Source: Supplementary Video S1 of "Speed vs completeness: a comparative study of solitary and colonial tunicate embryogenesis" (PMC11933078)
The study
The authors remove embryos of the colonial ascidian Botryllus schlosseri from the parent zooid, where they normally develop in a placental cup, and keep them in dishes of filtered seawater. They use live imaging, confocal microscopy and histology to stage embryogenesis and compare its timing with the solitary ascidian Ciona robusta.

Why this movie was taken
It is the live time-lapse part of the staging work. One embryo is seen in a single greyscale transmitted-light panel; no fluorescent marker is visible, and the paper describes none for live imaging. Per the methods, imaging was on a Keyence BZ-9000 at 23°C. The eggs are yolky and opaque; a vitelline coat and a thin layer of inner follicle cells surround them. Clock at lower left, from 0h00m to 65h00m in the usable frames; scale bar 100 µm. Not stated: the frame interval, the exact stage at 0h00m, and whether the clock counts from fertilization or from the start of filming.

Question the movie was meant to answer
What changes in outline, size, opacity and visible structure can be seen in an embryo kept outside the parent, and when?

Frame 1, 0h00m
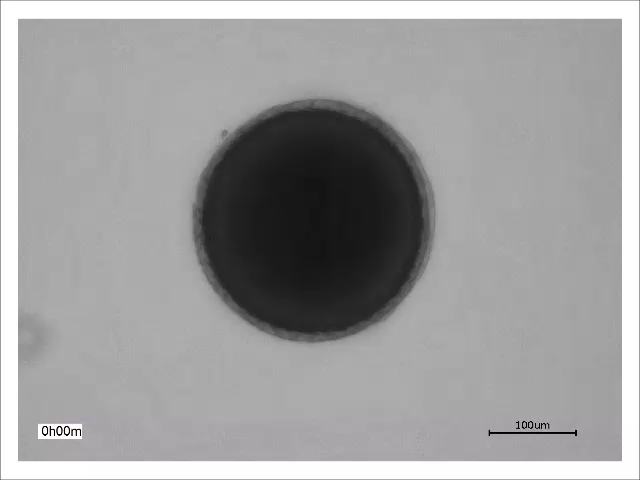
This Botryllus embryo is living on its own yolk, cut off from the placental cup that would normally hold it against the parent's body wall, beside the flow of seawater through the atrial chamber. In the colony, the fertilized egg cleaves, gastrulates, neurulates and grows a tail over about a week before a swimming tadpole is released. The large yolk reserve probably supplies most of the material and energy, so the experiment asks how far, and how fast, this programme runs in plain seawater at 23°C.

At 0h00m the embryo is a compact sphere roughly 255 µm across, and its yolk blocks nearly all transmitted light, hiding any internal cells or cavities. A translucent rim about 10–15 µm thick encloses it, which fits the vitelline coat and flattened inner follicle cells; the two cannot be separated cleanly here. The embryo nearly fills this envelope, leaving little visible perivitelline space.

No cleavage furrow, tail or pigment spot shows. The smooth outline argues against a few large, bulging blastomeres, unless a furrow is hidden by orientation. An uncleaved egg or a later embryo of many small, tightly packed cells would both fit, so the stage stays open until the outline changes.

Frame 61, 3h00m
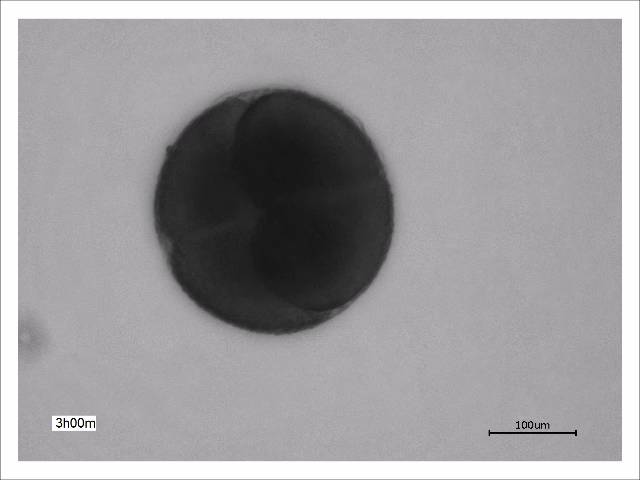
The embryo is cleaving: one yolk-filled cell becomes two equal blastomeres by 1h00m and at least four by 3h00m. This settles the stage left open earlier: at 0h00m it was most likely a fertilized, uncleaved egg. The first furrow cuts completely through the yolk, so cleavage is holoblastic. In animal cells generally, the mitotic spindle places an actomyosin ring that pinches the cell; here maternal proteins and RNAs probably drive these early divisions.

At the two-cell stage the blastomeres press against the envelope along their shared axis, and perivitelline space opens where the furrow rounds them inward. By 3h00m, two rounded cells overlap another pair. Four cells is the simplest count, but an eight-cell embryo could hide others behind them. The envelope stays about 275 µm across, consistent with partitioning of the egg without growth. The embryo has also shifted and probably turned, so its left–right and animal–vegetal axes cannot be assigned.

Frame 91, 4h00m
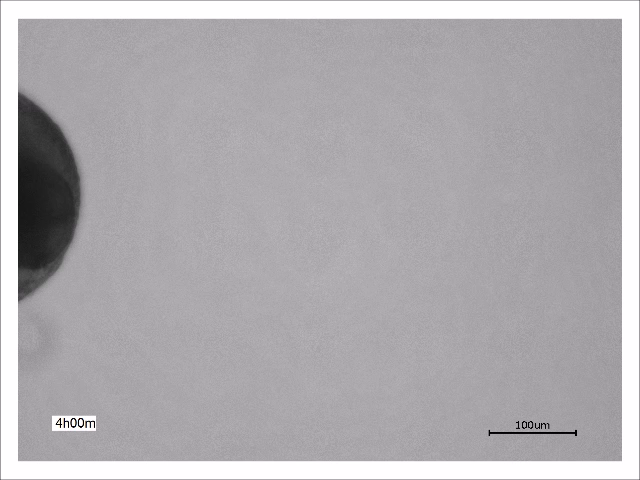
The embryo is probably still in early cleavage, but this frame cannot show whether another division has occurred, because most of it has moved out of view. At least one large, rounded blastomere edge lies inside the visible part, overlapping paler cytoplasm, with a small perivitelline gap beside it. The cells therefore remain coarse and distinct, with no sign that they have become a smooth mass of small cells.

The envelope's visible arc still fits a sphere about 270 µm across, so the coat has neither burst nor measurably swollen.

The embryo moved roughly 350 µm in an hour. A cleaving ascidian embryo has no muscle or tail to swim with, so it was probably carried or rolled by water movement or handling; a stage shift is less likely because the blurred speck nearby barely moved, unless that speck lies in the optics. In the parent, the placental cup would hold the embryo in place.

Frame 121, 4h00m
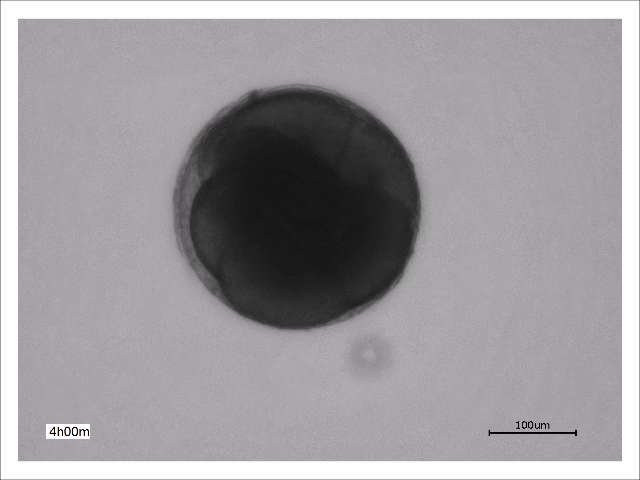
The embryo is still cleaving, and this whole view suggests that it has gone beyond four cells. Shallow clefts mark off a left, a lower and probably a right blastomere, while a faint boundary appears to divide the paler region above them in two. These four or five contours fit an eight-cell embryo with cells stacked in the light path, but yolk in the overlapping cells hides the centre, so the count remains provisional.

The cells now fit closely together and fill most of the roughly 280 µm envelope, leaving perivitelline space mainly beside the left cell. Adhesion between blastomeres probably flattens their contacts after division. The envelope shows no clear growth.

Both images read 4h00m on a clock that shows whole hours, so less than an hour probably separates them. The embryo and the nearby speck shifted together by roughly 380 µm, as expected if the field was re-centred. That does not explain the earlier displacement, when the embryo moved and the speck stayed put, so the embryo itself probably drifted or rolled between 3h00m and the first 4h00m image.

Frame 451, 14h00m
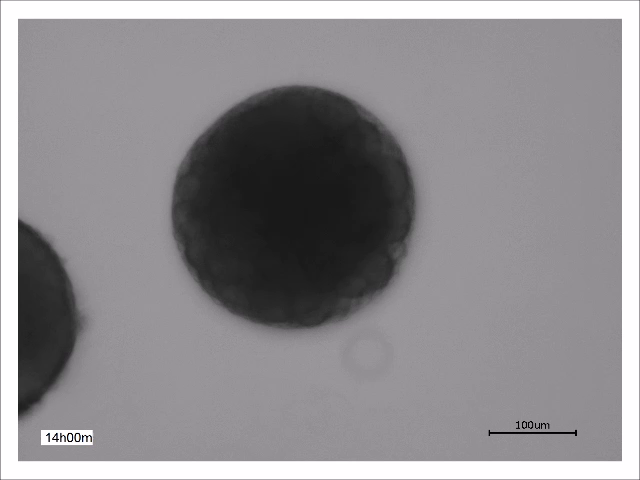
The embryo has divided its yolk among many small cells, without growing. At 5h00m, deep clefts still separate a few broad, rounded blastomeres, so the count beyond four that I suggested at 4h00m remains unproven. The first of two images marked 6h00m shows several rounded cells with clefts between them around the margin; in the second these cells have flattened together and only shallow notches remain. The blastomeres probably round up to divide and then flatten again by adhesion. Outlines become finer from 8h00m to 10h00m, and by 14h00m the margin is scalloped by cells roughly 15–30 µm wide.

The mass also pulls back briefly from part of one flank: a gap of about 20 µm opens there at 9h00m, has mostly closed an hour later, and the same flank looks flattened at 13h00m. The envelope stays about 280 µm across, so these are movements inside a fixed space, by shape change or by turning.

A late cleavage embryo or early gastrula would both fit at 14h00m, since yolk hides any inward cell movement and no blastopore is evident. Solitary Ciona at 18°C starts gastrulating at about 4–5 hours, so this yolky embryo is developing much more slowly. Broad cells with a clear boundary in a passing neighbour at 12h00m suggest that it lags behind.

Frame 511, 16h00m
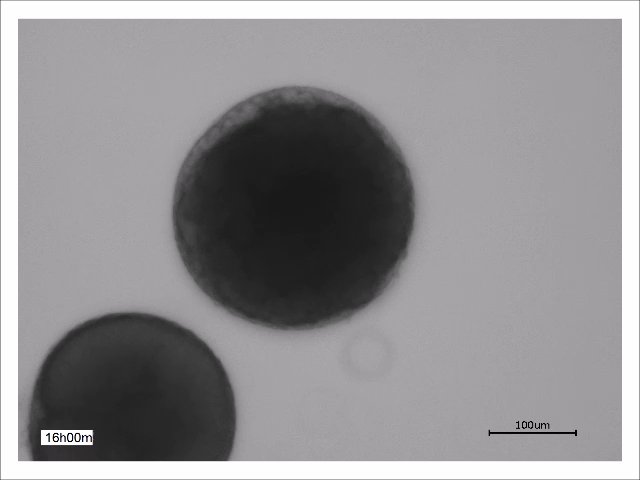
The embryo is again pulling its yolky mass away from one side of its envelope. A pale crescent is back by 15h00m and is about 20–25 µm wide at 16h00m, while the envelope stays near 280 µm and the opposite side remains close to it. The dark mass is flatter and more sharply edged beside the crescent, and the scalloping elsewhere has softened, which fits smaller or more tightly packed cells.

Gastrulation could be starting: in solitary ascidians, the vegetal side flattens as endoderm cells constrict their outer ends, then shorten and sink inward, and a similar actomyosin-driven change could open this gap. But a gap of about the same width appeared on this flank at 9h00m and had largely closed an hour later, so a crescent alone is weak evidence. No blastopore is visible and the axes remain unknown. The crescent's mottled texture probably comes from follicle cells on the envelope seen obliquely. Yolk-poor embryonic cells are an alternative, and rotation could have brought an existing gap into profile.

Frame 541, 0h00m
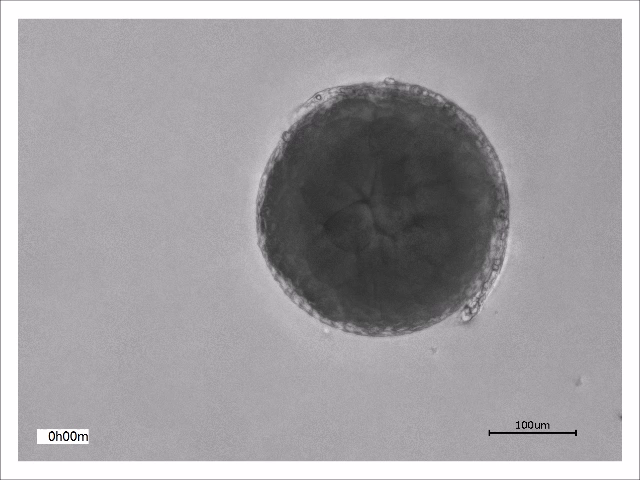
The clock's return to 0h00m begins a separate recording, almost certainly of another embryo, so the possible gastrulation at 16h00m is left unresolved. This embryo is already multicellular: curved clefts meet near its centre, outlining at least one cell roughly 50 µm across, with fainter boundaries running outward. Because it has divided by time zero, this clock probably counts from the start of filming, not from fertilization.

A faint line above and below the central junction may be the bilateral midline that cleavage establishes in ascidians. Coarse cells meeting at a point favour mid-cleavage seen near one pole, but yolk hides the deeper cells, and an early blastopore or a groove from a later stage cannot be excluded.

Rounded cells now resolve along the roughly 290 µm envelope, in a rim about 10–20 µm thick that is partly peeling at one edge. They are probably inner follicle cells, which supports that reading of the earlier mottled crescent.

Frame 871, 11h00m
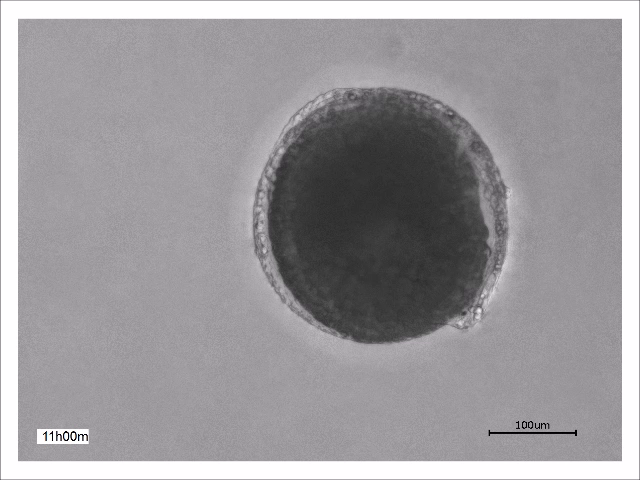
The embryo is dividing its yolk into finer cells and becoming a compact mass, perhaps with early gastrulation movements. The coarse central clefts of 0h00m are largely gone by 3h00m, apart from faint lines at 5h00m, and by 11h00m small cells give the margin a fine grain. The possible midline does not persist, so it remains unconfirmed. A paler patch replaces the central junction at 1h00m, is brightest at 2h00m and then weakens to a diffuse glow; light probably passes where cells part or where yolk is thinner, though a shallow dimple or internal cavity could look similar.

One flank flattens by 7h00m, and by 11h00m a clear gap and small notch separate it from the follicle layer. Vegetal cells sinking inward could do this, but the notch is not a proven blastopore. Other sides flatten at 1h00m and 9h00m, and cells bulge individually from the opposite flank at 10h00m, while the peeling follicle tag stays put, so the embryo may be turning inside its coat or changing shape reversibly. This weakens the gastrulation reading of the first embryo's crescent. The coat stays near 290 µm, showing no measurable swelling.

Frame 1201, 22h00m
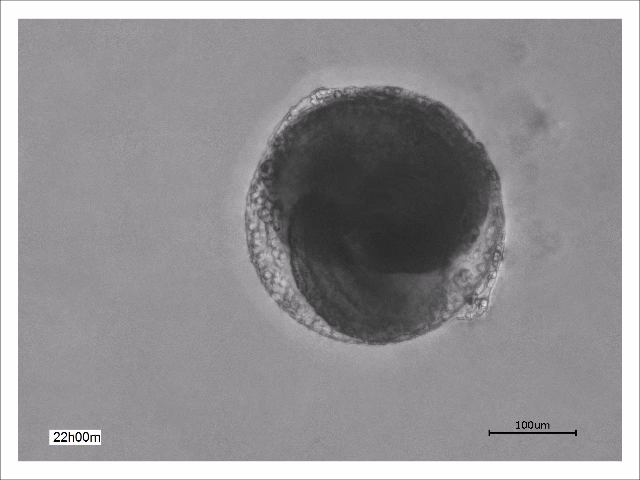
The embryo has formed a tailbud, splitting its single yolky mass into a trunk and a tail. Internal separation shows first: by 13h00m, after an abrupt turn inside the coat, a sharply bounded, very dark mass fills one half and a paler, speckled region the other. The dark part is probably yolk-rich endoderm, and the contrast between the two regions persists to about 17h00m. The embryo tapers by 14h00m, indentations on both flanks mark off the future tail by 16h00m, and a deep cleft separates a broad, blunt tail by 18h00m. By 22h00m the tail curves around the trunk against the coat, which still measures about 290–300 µm, so the embryo lengthens by rearranging its tissue and folding within a fixed space.

In solitary ascidians, notochord cells intercalate into a single file, driving much of this early elongation. Similar convergent extension is likely here; faint lengthwise lines in the tail at 22h00m could be notochord or muscle borders. The tail passes more light than the trunk, probably because it is thinner and most yolk stays in trunk endoderm.

The trunk and tail change position between 20h00m and 22h00m, so the embryo probably turned again. The flattening at 11h00m now more likely belongs to late gastrulation or neurulation than to early gastrulation, although neural tube closure was never visible.

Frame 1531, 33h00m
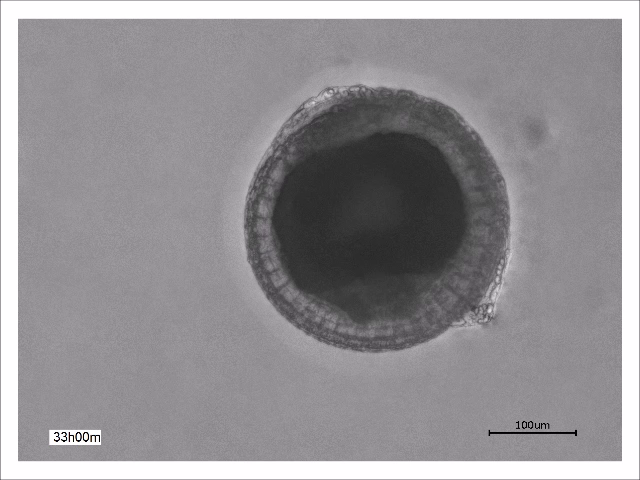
The embryo is lengthening its tail into a long, thin band that wraps most of the way around the trunk. The tail is still short and broad at 23h00m. By 25h00m it follows much of the coat, and by 29h00m it nearly encircles the trunk. So abrupt a change probably combines elongation with the embryo turning to show the tail edge-on.

Inside the tail, a pale row crossed by walls is faintly visible by 25h00m and sharpens by 32h00m to 33h00m, when the walls repeat regularly about every 20 µm. It is most likely notochord cells stacked in single file, the arrangement convergent extension produces in solitary ascidians, and this strengthens the earlier suggestion. Flanking muscle cells could also look segmented. The darker outer band is probably muscle and epidermis.

Yolk keeps most of the trunk opaque, and no sensory pigment is visible. A diffuse, slightly paler patch inside the trunk persists from about 24h00m to the end of this interval; it could be an internal cavity or simply thinner yolk. A paler lobe at one trunk edge from 30h00m could be the tail root or developing head tissue. The coat measures about 305 µm, at most 2–3% wider, so most tail growth is accommodated by coiling.

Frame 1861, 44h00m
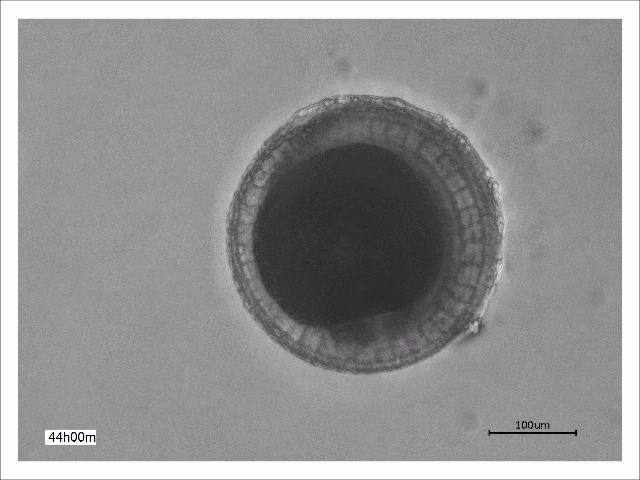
The embryo is refining its larval tail rather than making new large structures. By 38h00m to 44h00m, the single row of pale cells is clear around much of the coil. Near the trunk, darker tissue now shows on both sides of it, as expected of a notochord between muscle and epidermis, and this makes notochord more likely than segmented muscle. The walls still repeat about every 20 µm, so the cells have not visibly lengthened since 33h00m, and there is no continuous lumen. In Ciona, notochord cells later secrete fluid pockets that merge into a hydrostatic rod; that stage is not evident here, and some of the added clarity may come from focus or slight turning.

The coat widens slowly from about 305 to 317 µm, now clearly above its roughly 290 µm start. Water uptake by notochord or perivitelline fluid could cause this, as could the tail pressing outward.

The trunk becomes rounder and its notched outline smooths, but it remains about 220 µm wide and opaque, so yolk still fills it. No sensory pigment or hatching is visible, and frames hours apart cannot reveal twitching.

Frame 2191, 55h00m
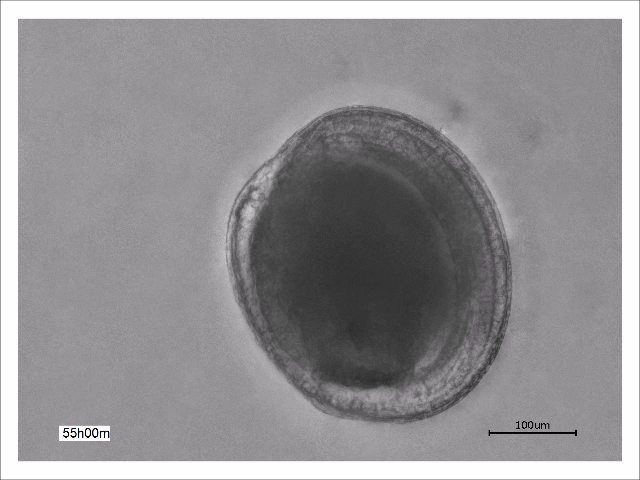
The embryo is leaving its spherical shape, probably because the layer around it is yielding while the trunk and tail press outward. A notch appears on one flank by 46h00m. From then to 49h00m the outline becomes clearly oval by stretching one way and narrowing the other, while its projected area hardly changes. Swelling alone would not do that, so release of the coil from a round constraint is likely. Lengthening then continues at roughly 4 µm an hour, with the area now growing as well, to about 370 by 310 µm at 55h00m.

The beaded follicle cells and the peeling tag disappear from much of the margin between 45h00m and 49h00m, leaving a smoother edge, so this layer has probably slipped or been shed. The remaining edge could be vitelline coat or larval tunic. The pale core of the tail ends in a rounded tip beside the notch, which probably marks where the two ends of the coil meet. Notochord swelling and tail stiffening could supply the push, perhaps helped by enzymes weakening the coat. No torn coat edge or freed tail is visible, so this is not proven hatching, and damage or osmotic swelling outside the parent remains possible.

The trunk lengthens and becomes less uniformly opaque, which fits yolk spreading, thinning or being consumed. The notochord's cross-walls fade, but tail turning or defocus could explain that as well as lumen formation. No definite sensory pigment is visible.

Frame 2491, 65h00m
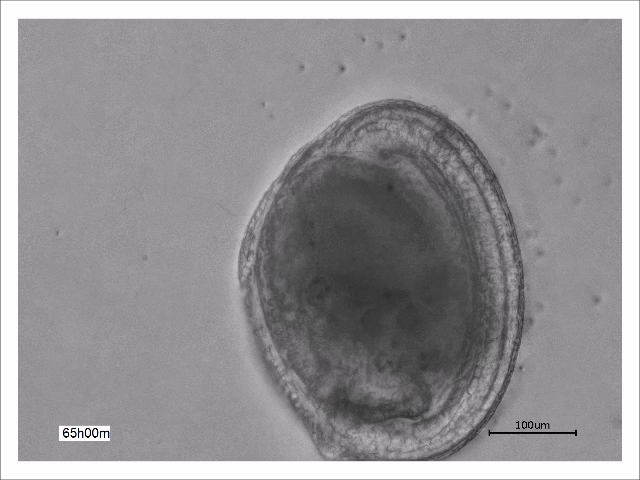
The embryo is still stretching its late-larval body and thinning its yolk, but it has not visibly hatched. It lengthens faster than before between 55h00m and 58h00m, from about 370 to 400 µm, and exceeds 415 µm by 65h00m. One end reaches the edge of view from about 60h00m, so any later slowing cannot be judged. Its width settles near 330 µm. The tail bows out into a corner beside one trunk end by 61h00m to 65h00m, as the older flank notch smooths. A stiffening, fluid-swelling notochord may be straightening the coiled tail against a softened coat, although osmotic swelling remains possible. In the parent, tails coil from one turn to about one and a half turns over the last two days before hatching (PMC4006837, 18–19°C), so an unhatched embryo here need not be arrested.

The trunk grows from roughly 260 to 305 µm and passes more light, first toward its edges and that same end. There, a dark, sharply edged pad with paler tissue behind it becomes distinct, perhaps the head forming adhesive papillae. Yolk being consumed or spread through a larger trunk would both clear it; sharper focus may add detail. The tail's long parallel layers persist, but no notochord lumen can be confirmed. Tiny dark trunk dots are too ambiguous to call sensory pigment.

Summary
The movie shows two Botryllus embryos developing on their own yolk inside a follicle-covered coat. The first, probably uncleaved at 0h00m, divides completely: two cells by 1h00m, at least four by 3h00m, then a finely scalloped mass by 14h00m. A gap under its coat at 15–16h00m could mark gastrulation, but a similar gap at 9h00m largely closed again and no blastopore is visible.

The second embryo is already multicellular at its own 0h00m, so the two clocks cannot be joined. Its cells become fine by 11h00m, and by 13h00m a dark, probably endodermal yolk mass is set apart from paler tissue. It tapers by 14h00m, has a distinct tailbud by 18h00m, and wraps its tail most of the way around the trunk by 29–33h00m. A single row of probable notochord cells, with walls about every 20 µm, supports this tail. Convergent extension, known from solitary ascidians, probably lengthens it while the coat forces it to coil. The coat widens slowly to 44h00m; the embryo then becomes oval between 46h00m and 49h00m, swells further and passes more light by 65h00m, when it has not visibly hatched.

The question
The movie answers this partly. Outline and size are clear: rounded blastomeres (first recording, 3–6h00m), finer cells (14h00m), then in the second embryo a tailbud (16–22h00m), a coiled tail (25–33h00m) and an oval body (46–65h00m). The coat stays near 290–300 µm through tailbud formation, reaches about 317 µm by 44h00m, and the whole exceeds 415 by 330 µm at 65h00m. Opacity drops first in the tail, then gradually in the trunk from about 46–48h00m.

Gastrulation, neurulation, sensory pigment and hatching are not resolved, because of yolk, embryo turning and the final crop. In colonies a tail of about one turn marks roughly two days before hatching (PMC4006837), so no hatching by 65h00m need not mean arrest. With two embryos and no stated fertilization time, absolute timing remains uncertain.

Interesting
First, the second embryo and its coat may grow about 1.7- to 1.9-fold in volume between 0h00m and 65h00m, if depth matches width. Yolk alone cannot supply that volume, so water uptake is likely. I am fairly sure of the enlargement, but not whether it is normal or caused by culture. Comparing embryos left in the parent with others at several salinities would test this.

Second, beaded follicle cells disappear from much of the margin at 45–49h00m, as the oval shape appears with little change in projected area. That fits release of a coiled tail from a round constraint better than swelling at that moment, though swelling could have stripped the cells off. The coincidence is clear; cause is a guess. Removing follicle cells early and measuring coat stiffness would separate these.

Third, the trunk clears toward its edges and at one end, beside a possible papilla-forming pad. Head tissue may exhaust its yolk first, or yolk may simply spread thinner. My confidence is low. Yolk-protein staining in serial sections, with papilla markers, would test it.

